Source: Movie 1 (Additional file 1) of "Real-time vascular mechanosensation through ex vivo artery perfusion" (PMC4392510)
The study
The authors describe a method in which a segment of aorta is dissected from an adult wild-type mouse, cleaned, loaded with a calcium dye, tied onto a perfusion needle and perfused with DMEM under an inverted microscope, to record how intact vessel tissue responds to fluid shear stress. Acetylcholine is used in separate recordings as a viability control.

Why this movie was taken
It is the recording with flow alone. Left panel: differential interference contrast (DIC) view of the artery segment. Right panel: fluorescence of the calcium indicator Fluo-2 AM in pseudocolour, captured simultaneously; the colour bar runs from purple (lowest calcium) to white (highest). A baseline of at least 15 s is recorded before the pump is switched on; an arrow labelled "flow" marks perfusion and its direction (right to left). The printed number is time in seconds, 00 to 87, about 1 frame per second (1.07 s per frame in the methods). No scale bar is given.

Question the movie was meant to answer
Does calcium signal in the artery wall change when flow is applied, when and where, and does the tissue stay in position and in focus?

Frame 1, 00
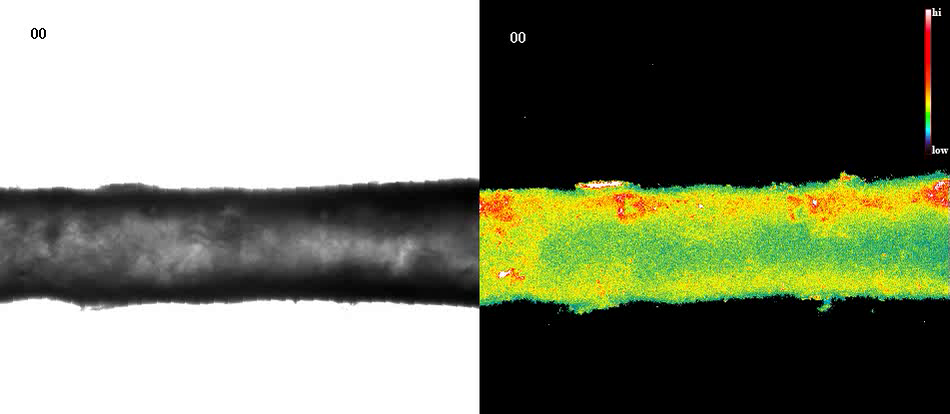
The system is a living segment of mouse aorta, a tube lined by endothelium, wrapped in smooth muscle and elastic sheets, with adventitia outside. In arteries generally, endothelial cells sense the drag of flow through mechanosensitive channels such as Piezo1, junctional complexes and, in some cells, primary cilia. Calcium enters or leaves stores and activates eNOS, and nitric oxide then relaxes the muscle. Smooth muscle uses calcium for the opposite purpose, contraction, and can also respond to the stretch that pressure imposes. The experiment asks whether starting flow raises calcium in this intact wall.

The vessel is now at rest: no flow arrow is shown, and the DIC view shows an intact, nearly straight tube with small tags of tissue on its outer surface, probably leftover adventitia. Fluo-2 already reports an uneven baseline, low to intermediate along the central axis and higher toward the sides, especially one flank, where a few patches near the top of the scale stand out. Some of these may be injured or heavily loaded cells. Because Fluo-2 is not ratiometric and the curved flanks are optically thicker, these differences need not mean different resting calcium. Cell layers are not resolved, so change over time at each site will be the useful measure.

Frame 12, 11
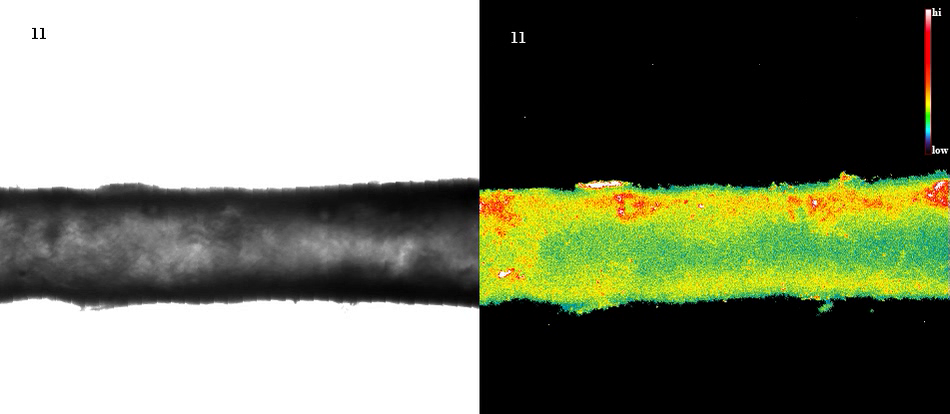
The artery wall stays at rest through these 11 s, still without a flow arrow, and Fluo-2 shows no calcium rise, spreading wave or repeated flashing above frame-to-frame noise. The high-signal patches along one flank keep their places, shapes and approximate levels. That steadiness argues against them being cells caught in a brief calcium spike. It fits lasting differences in dye loading or tissue thickness, or damaged cells with persistently high calcium, but cannot separate these.

The vessel outline and diameter also hold steady in DIC, so the smooth muscle shows no visible contraction or relaxation, and the tissue remains in position and focus. At about one frame per second and this magnification, brief or subcellular events, such as the calcium sparks known in arterial smooth muscle, could go unseen. Still, the stable baseline, without obvious bleaching, means that a later sustained change across the wall would be unlikely to be mere drift.

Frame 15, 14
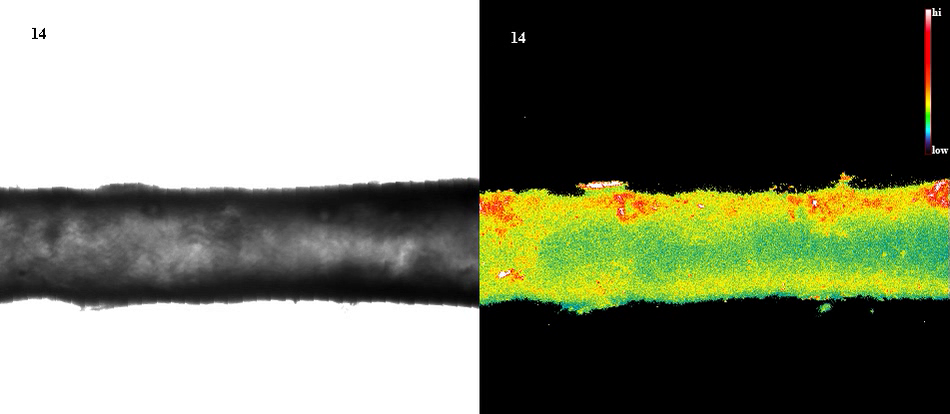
The artery wall is still at rest, with no flow arrow, and over these 3 s Fluo-2 reports no calcium rise in the central wall or either flank. The high-signal patches keep their outlines and levels, so no neighbouring region is being recruited as it would be if a calcium wave were spreading from them.

The thin low-signal rim along the more strongly labelled flank is missing now, but it comes and goes from one frame to the next while the DIC outline stays fixed. The muscle is therefore not contracting and the edge cells are not losing calcium. The rim's signal is no lower than that of the central wall, which never drops out, so the edge is probably being masked in the display rather than dimming below a cutoff. Calcium changes at that margin should be discounted, and the wall inside it is the safer place to look for a response. With about 14 s of quiet baseline, the unstimulated tissue shows no visible spontaneous wall-wide calcium activity on this timescale.

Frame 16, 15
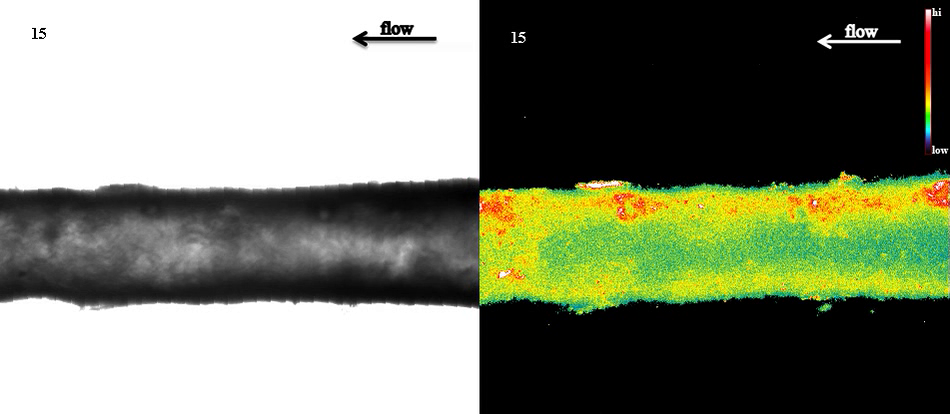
Perfusion starts here, with the flow arrow now shown, and the vessel responds mechanically at once. In DIC the upstream third widens by about 1% of the vessel diameter, the downstream third narrows by just under 1%, and the wall is tugged slightly downstream, after holding still through the whole baseline. Pressure entering from the upstream end, with drag and tension along the tube, is the likely cause; this is too fast for aortic muscle to have contracted. Endothelial cells along the lumen may therefore feel stretch as well as drag.

The wall shows no calcium response yet: Fluo-2 stays at its baseline level in the central wall and both flanks, and the high-signal patches keep their sites and extent. The rim along the strongly labelled flank is back, the same on-off display change of that margin seen before flow, not calcium entering edge cells.

A silent first second is unsurprising, because in cultured endothelium flow-evoked calcium rises often take seconds or longer to build through channel opening and store release. The fluorescence picture shows no matching displacement of the wall, so this frame is a firm zero point for the mechanical response but a less certain one for calcium delay.

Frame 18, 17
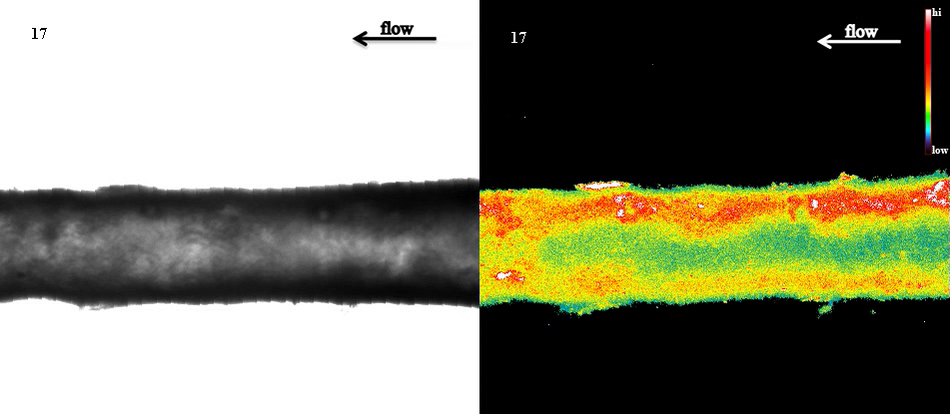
The artery wall now responds to flow: calcium reported by Fluo-2 rises along both flanks over the whole visible length. The wall was still at baseline at 16 s, so the rise appears within one frame, about 2 s after the flow arrow. The strongly labelled flank climbs by about a third of its displayed level at the upstream end and about half as much downstream; the opposite flank gains about a fifth, while the central axis changes by only a few per cent. No travelling front is resolved, so many cells probably sense the stimulus nearly together, although a wave crossing the field within a second would be missed.

Rapid entry through mechanosensitive channels, perhaps with store release, is a plausible source. Endothelium is the likely sensor, but the wall is also being deformed: in DIC the downstream third has narrowed by about 1.5% and moved slightly downstream, and the upstream third is still a little wider than at rest. Stretch of smooth muscle could therefore contribute, and flanks seen edge-on may exaggerate either effect.

The uneven pattern, with a nearly unchanged centre and dim outer tags, argues against a uniform illumination jump, but deformation or a small change of focus is not excluded. Several high-signal patches also intensify, so they are not all inert, damaged tissue.

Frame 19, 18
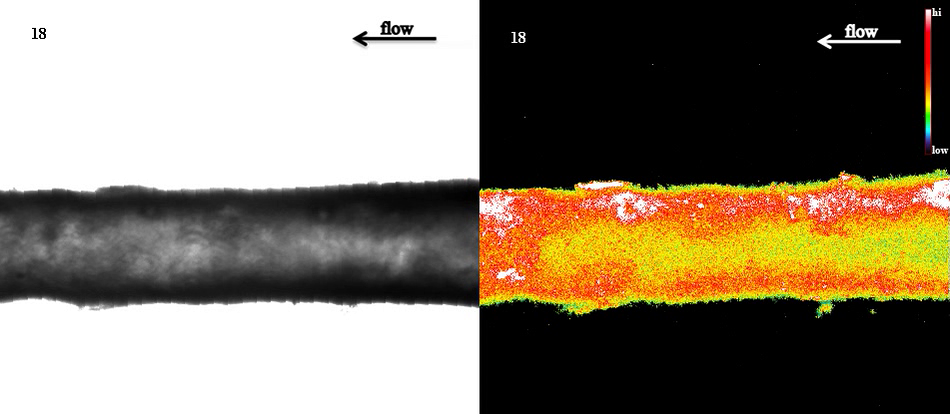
The wall appears to signal everywhere at 18 s, with Fluo-2 higher along the central axis, in both flanks and in the outer tags, and patches on the strongly labelled flank at the top of the scale. This picture cannot be read as a calcium peak, however: its fine grain repeats that of the 16 s picture, and the whole wall follows one fixed brightness conversion from it, with no region standing out beyond that. It is the resting pattern shown at higher contrast, not a new view of the cells. The jump in the central wall and in tags lying outside it, which need not follow luminal flow, fits such a change.

The spread from flanks to centre is therefore not established, and neither is any delay of the central wall, synchronous entry or gap-junction spread. The evidence for a calcium response so far rests on the uneven rise in the flanks at 17 s.

The DIC picture is new and shows the wall still adjusting to flow: the downstream third has narrowed by about 2% and shifted a little downstream, while the upstream third is giving up part of its first widening. That is probably passive strain as pressure and tension redistribute, since muscle contraction is usually slower.

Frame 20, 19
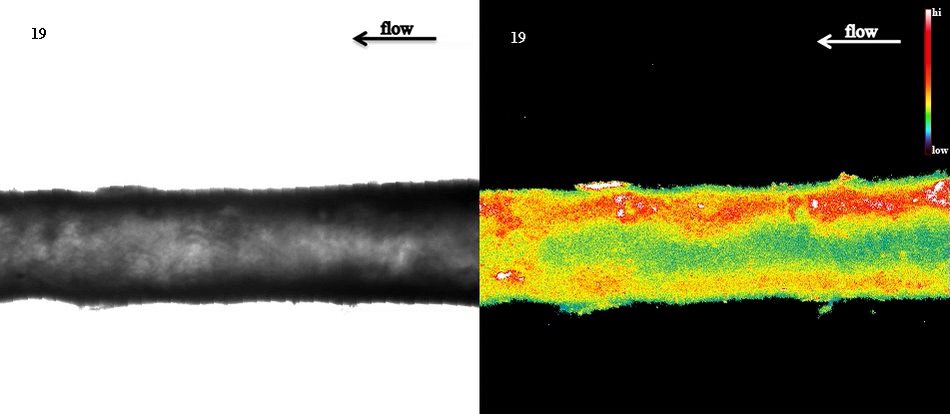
The wall appears to fall back from the 18 s level, but this fluorescence picture is the 17 s picture again, down to its grain: flanks raised, most strongly at the upstream end of the strongly labelled flank, and centre near rest. A living wall would not return to an identical noise pattern. The frame therefore adds no measurement of calcium at 19 s, and the apparent fall says nothing about pumps, channel inactivation or recovery speed. Nor can the pattern be assigned securely to 17 s rather than 19 s, so the delay from flow to calcium rise is uncertain by at least 2 s.

The real content of this second is mechanical. In DIC the downstream third stays about 2% narrower than at rest and displaced downstream, close to its greatest excursion, while the upstream third keeps only a small part of its initial widening. The repeated fluorescence picture is not paired with this DIC view, so the two panels were not simply recorded together at this point.

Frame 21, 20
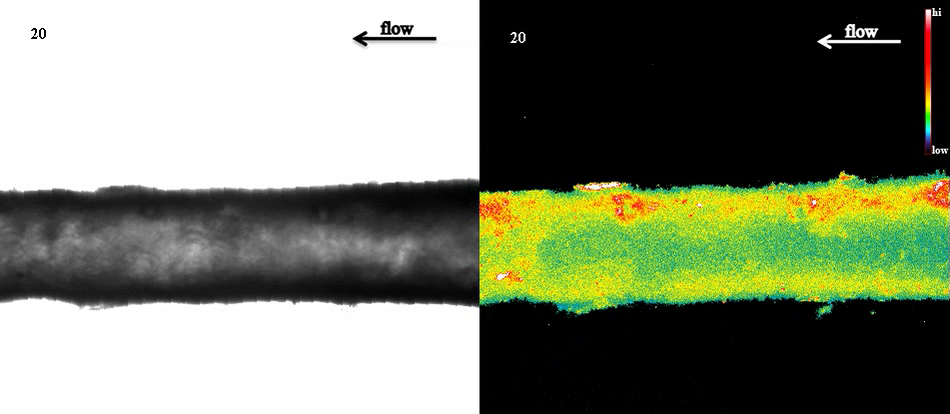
The wall's calcium signal is back at about its resting level under continued flow, and this picture is new. Averaged over the wall, Fluo-2 is within about 2% of its pre-flow level; the central axis and strongly labelled flank are if anything slightly lower than before, and the opposite flank is level. No front moves along the vessel. If the raised flanks seen earlier were calcium, SERCA and plasma-membrane pumps have removed it by now, with entry channels closed or desensitised, but no independent picture shows the decay, so its speed and mechanism are unknown.

The downstream wall is now also displaced downstream in the fluorescence picture for the first time. DIC showed that displacement from 15 s and has already begun to reverse it. The calcium panel therefore seems to run behind the DIC panel by several seconds, which makes the interval between flow and calcium rise unreliable.

In DIC the downstream third is at its narrowest, a little over 2% below rest, and the upstream third remains slightly wide. Focus holds, and the change is probably passive strain rather than muscle contraction.

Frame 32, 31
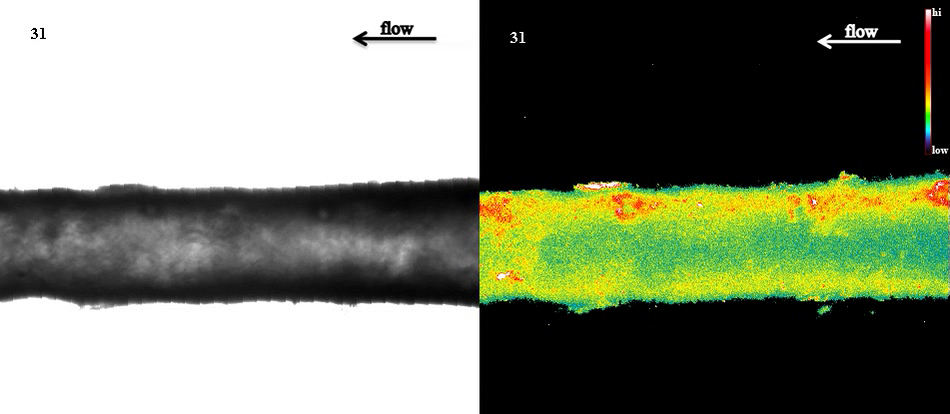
The artery wall has settled into a steady calcium signal under continued flow. From about 20 to 31 s, Fluo-2 stays close to pre-flow, averaging about 3% below it, with the strongly labelled flank and centre slightly low. The high-signal patches keep their places, and no second rise, oscillation or travelling wave appears. The raised state was thus over by 20 s; its true duration is unknown because only the flank pattern of 17 s, shown again at 19 s, is an independent picture of it.

If that rise was calcium, it was tied to flow onset rather than to its persistence. Channel inactivation with pumping would explain this, as would a brief pressure pulse. Elsewhere, fast-inactivating Piezo1 gives a transient and TRPV4 a sustained phase in cultured endothelium [PMC7948745]. A steady level does not mean sensing has stopped, since flow also activates eNOS through phosphorylation [PMC8933003].

The wall also finds a new mechanical balance: in DIC the upstream third re-widens to about 1% above rest, and the downstream third recovers to about 1.5% below it. The fluorescence picture repeats these movements roughly 3 to 4 s later, so the panels are not exactly in step. This looks like passive strain, with no clear sign of active contraction or dilation.

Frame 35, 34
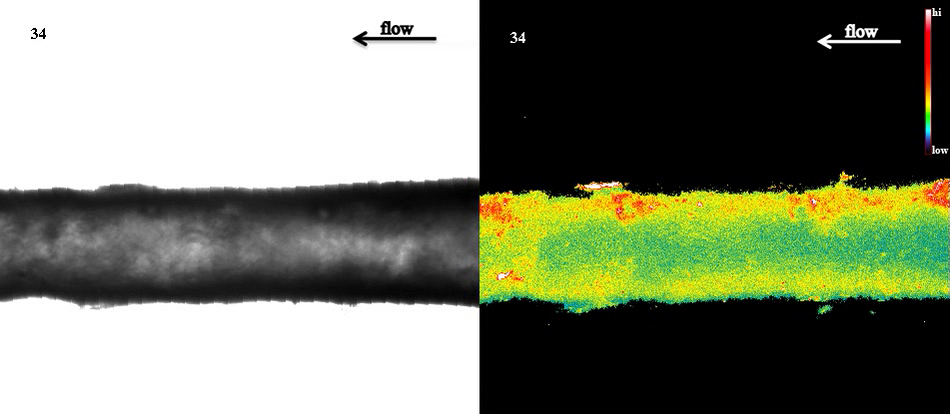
The artery wall holds its calcium level through these 3 s of continued flow. Fluo-2 stays nearly level in the central axis and both flanks, and the high-signal patches neither spread nor flash, so calcium entry and removal are probably close to balance. About 19 s into perfusion there is still no visible second rise, which in other cells can come from repeated store release. Unsynchronised oscillations in single cells could average out in this unresolved, multilayered wall.

The dim rim along the strongly labelled flank drops out at 34 s, but the wall just inside it keeps its level and the DIC outline does not move. The dimmer central wall stays fully visible, so this is probably the display masking that margin, not calcium loss or contraction. It leaves the interior unchanged, so it cannot account for the uneven flank rise at 17 s.

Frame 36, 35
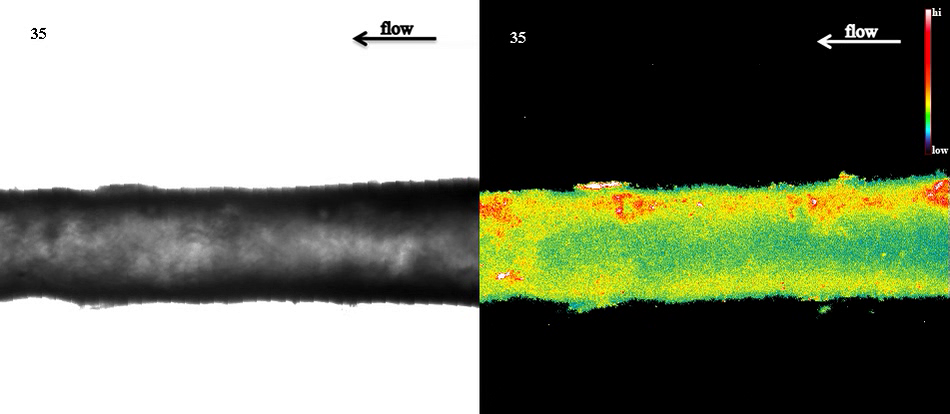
The artery wall stays at its steady calcium level, about 20 s into perfusion. Fluo-2 is unchanged beyond noise in the central axis and both flanks, and the high-signal patches keep their sites without recruiting neighbouring tissue. Entry and removal of calcium therefore probably remain near balance while flow continues, although small or unsynchronised responses of single cells would not be resolved here.

The dim rim along the strongly labelled flank is back within one frame, while the wall just inside it keeps its level and the DIC outline stays fixed. That supports an on-off change in how the margin is displayed rather than calcium entering edge cells or the muscle relaxing. The tissue remains in place and in focus, with no visible change in diameter since 34 s.

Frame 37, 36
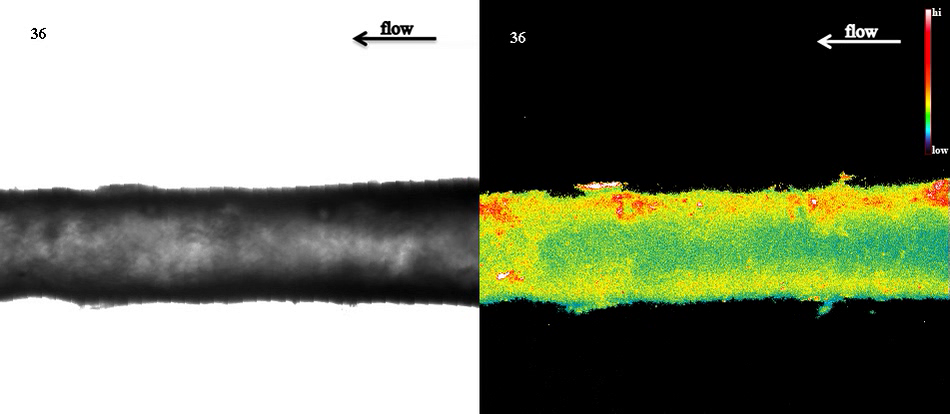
The artery wall keeps its steady calcium level about 21 s into perfusion. Fluo-2 is unchanged beyond noise along the central axis and in the strongly labelled flank. The opposite flank looks at most marginally higher, within the usual frame-to-frame variation, and the high-signal patches neither move nor recruit neighbouring tissue. Calcium entry and removal therefore probably remain near balance, with no visible second response to sustained flow.

The only clear differences are at the outer margins. The dim rim along the strongly labelled flank drops out again, while dim signal appears along the opposite edge and joins a small tag, probably adventitia, to the wall. Because the two edges change in opposite directions, neither a uniform illumination change nor a wall-wide calcium change explains them well. The DIC outline and internal patches stay fixed, so this is more likely a change in how the margins are displayed than calcium spreading into the tag or the muscle changing diameter.

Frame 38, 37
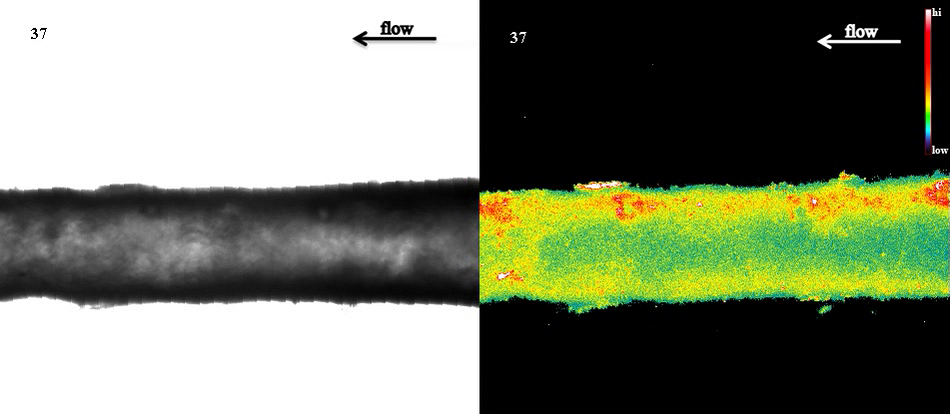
The artery wall stays at its steady calcium level about 22 s into perfusion, so entry and removal of calcium still appear balanced and no second response to flow is visible. Fluo-2 is unchanged beyond noise in the central axis and both flanks, and the high-signal patches keep their places without recruiting neighbouring tissue.

Both margin changes from 36 s have reversed within one frame: the dim rim along the strongly labelled flank returns, while the small tag on the opposite side loses its dim link to the wall. The tag's core stays lit and the DIC outline is fixed, so the tag has not detached and the muscle has not visibly changed diameter. This quick reversal, again in opposite directions at the two edges, points to changes in the display of the margins rather than calcium moving into or out of outer cells.

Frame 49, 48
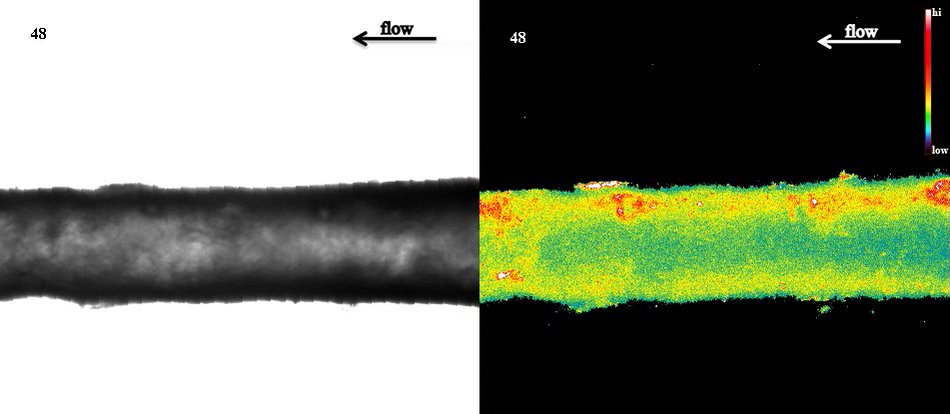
The artery wall shows no second calcium response through 33 s of perfusion. Fluo-2 stays nearly level in both flanks and along the central axis, with no wave or oscillation, and the high-signal patches recruit no neighbours. At most, the strongly labelled flank and upstream central wall dim slightly by 48 s. This is barely beyond frame-to-frame variation, and a slow calcium fall, dye loss or bleaching could each explain it. Sustained flow is therefore not visibly building calcium in the wall, which fits a response tied to flow onset, though small or unsynchronised single-cell signals remain unresolved.

The DIC outline, diameter and focus also hold. That does not rule out nitric oxide release: in vessel-relaxation experiments the muscle is usually precontracted so that dilation can show, and no such treatment is mentioned here. If this aorta has little resting tone, endothelial signalling could proceed without visible widening.

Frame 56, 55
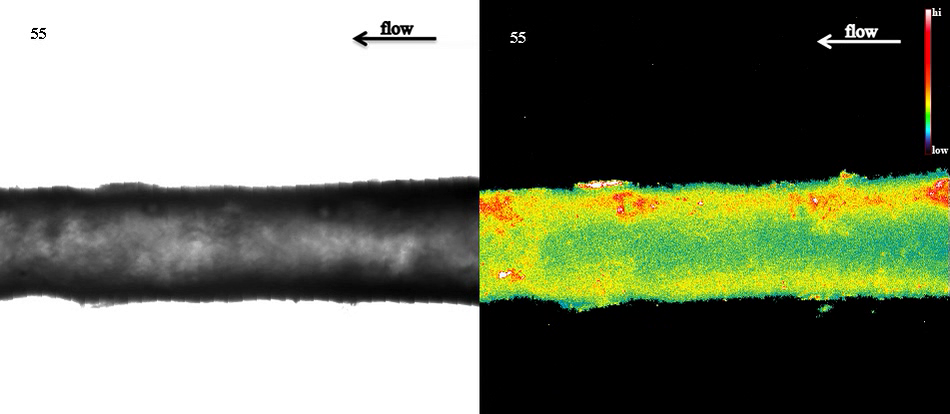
The artery wall shows no new calcium response between 48 and 55 s, about 40 s into perfusion. Fluo-2 stays level beyond noise in both flanks and along the central axis, and the high-signal patches keep their places within the tissue without spreading. The cells therefore probably still balance calcium entry against removal, with no sign that prolonged flow re-triggers the brief response seen at onset. Unsynchronised signals in single cells would still be missed.

The slight dimming suspected at 48 s does not clearly progress, so any dye loss, bleaching or slow calcium fall is too small to detect over these 7 s. The vessel is not perfectly still: in DIC the whole tube shifts sideways, toward the strongly labelled flank, by about 1% of its diameter in two small steps at 49 and 53 s. Both edges move together and the diameter holds, so this is displacement of the perfused segment, not contraction or relaxation by the muscle. The dim rim of that flank also thins at 53 s and is restored by the next frame while the wall inside it is unchanged.

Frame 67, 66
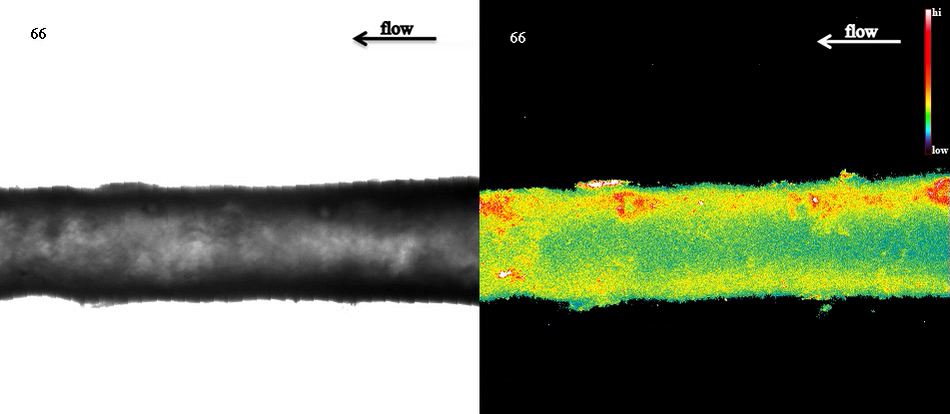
The artery wall still shows no second calcium response about 51 s into perfusion, but its Fluo-2 signal is now sinking very slowly. Between 55 and 66 s both flanks and the central axis dim slightly, with no front moving along the vessel. The wall now averages some 4 to 5% below its pre-flow level, which supports the faint decline suspected at 48 s but too small to confirm by 55 s.

Cells lowering their calcium through continued pumping could produce such a drift. Bleaching, or Fluo-2 being exported or leaking from cells, is at least as likely because the change is gradual and spread over the whole wall. A non-ratiometric dye cannot separate these. The drift is far too slow for bleaching at this rate to explain how the flanks, raised at 17 s, were back near rest by 20 s.

The high-signal patches keep their places and recruit no neighbours. The DIC outline and focus nearly hold, with no visible contraction or dilation.

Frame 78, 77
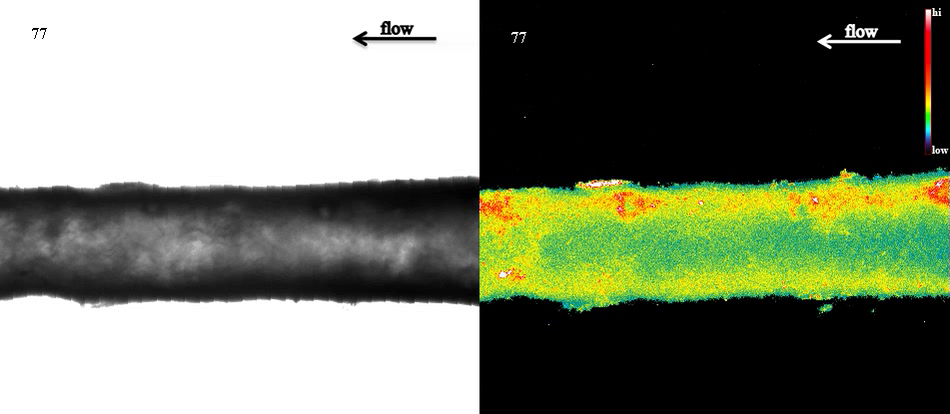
The artery wall shows no second calcium response about 62 s into perfusion. Between 66 and 77 s Fluo-2 stays level within noise in both flanks and along the central axis, and the high-signal patches neither flash nor recruit neighbours. The brief rise at flow onset has therefore not recurred in about a minute of continued flow, which would fit cells that responded to the change in flow and then adapted, although unsynchronised single-cell signals would still be hidden.

The slow dimming pauses here, leaving the wall about 5% below its pre-flow level. Any bleaching, dye loss or gradual calcium fall is close to the detection limit over these 11 s.

Most of the dim rim along the strongly labelled flank drops out at 75 s and is back by 77 s while the wall inside it is unchanged, the same on-off change of the displayed margin as before. The DIC outline, diameter and focus hold, so the muscle shows no visible contraction or relaxation.

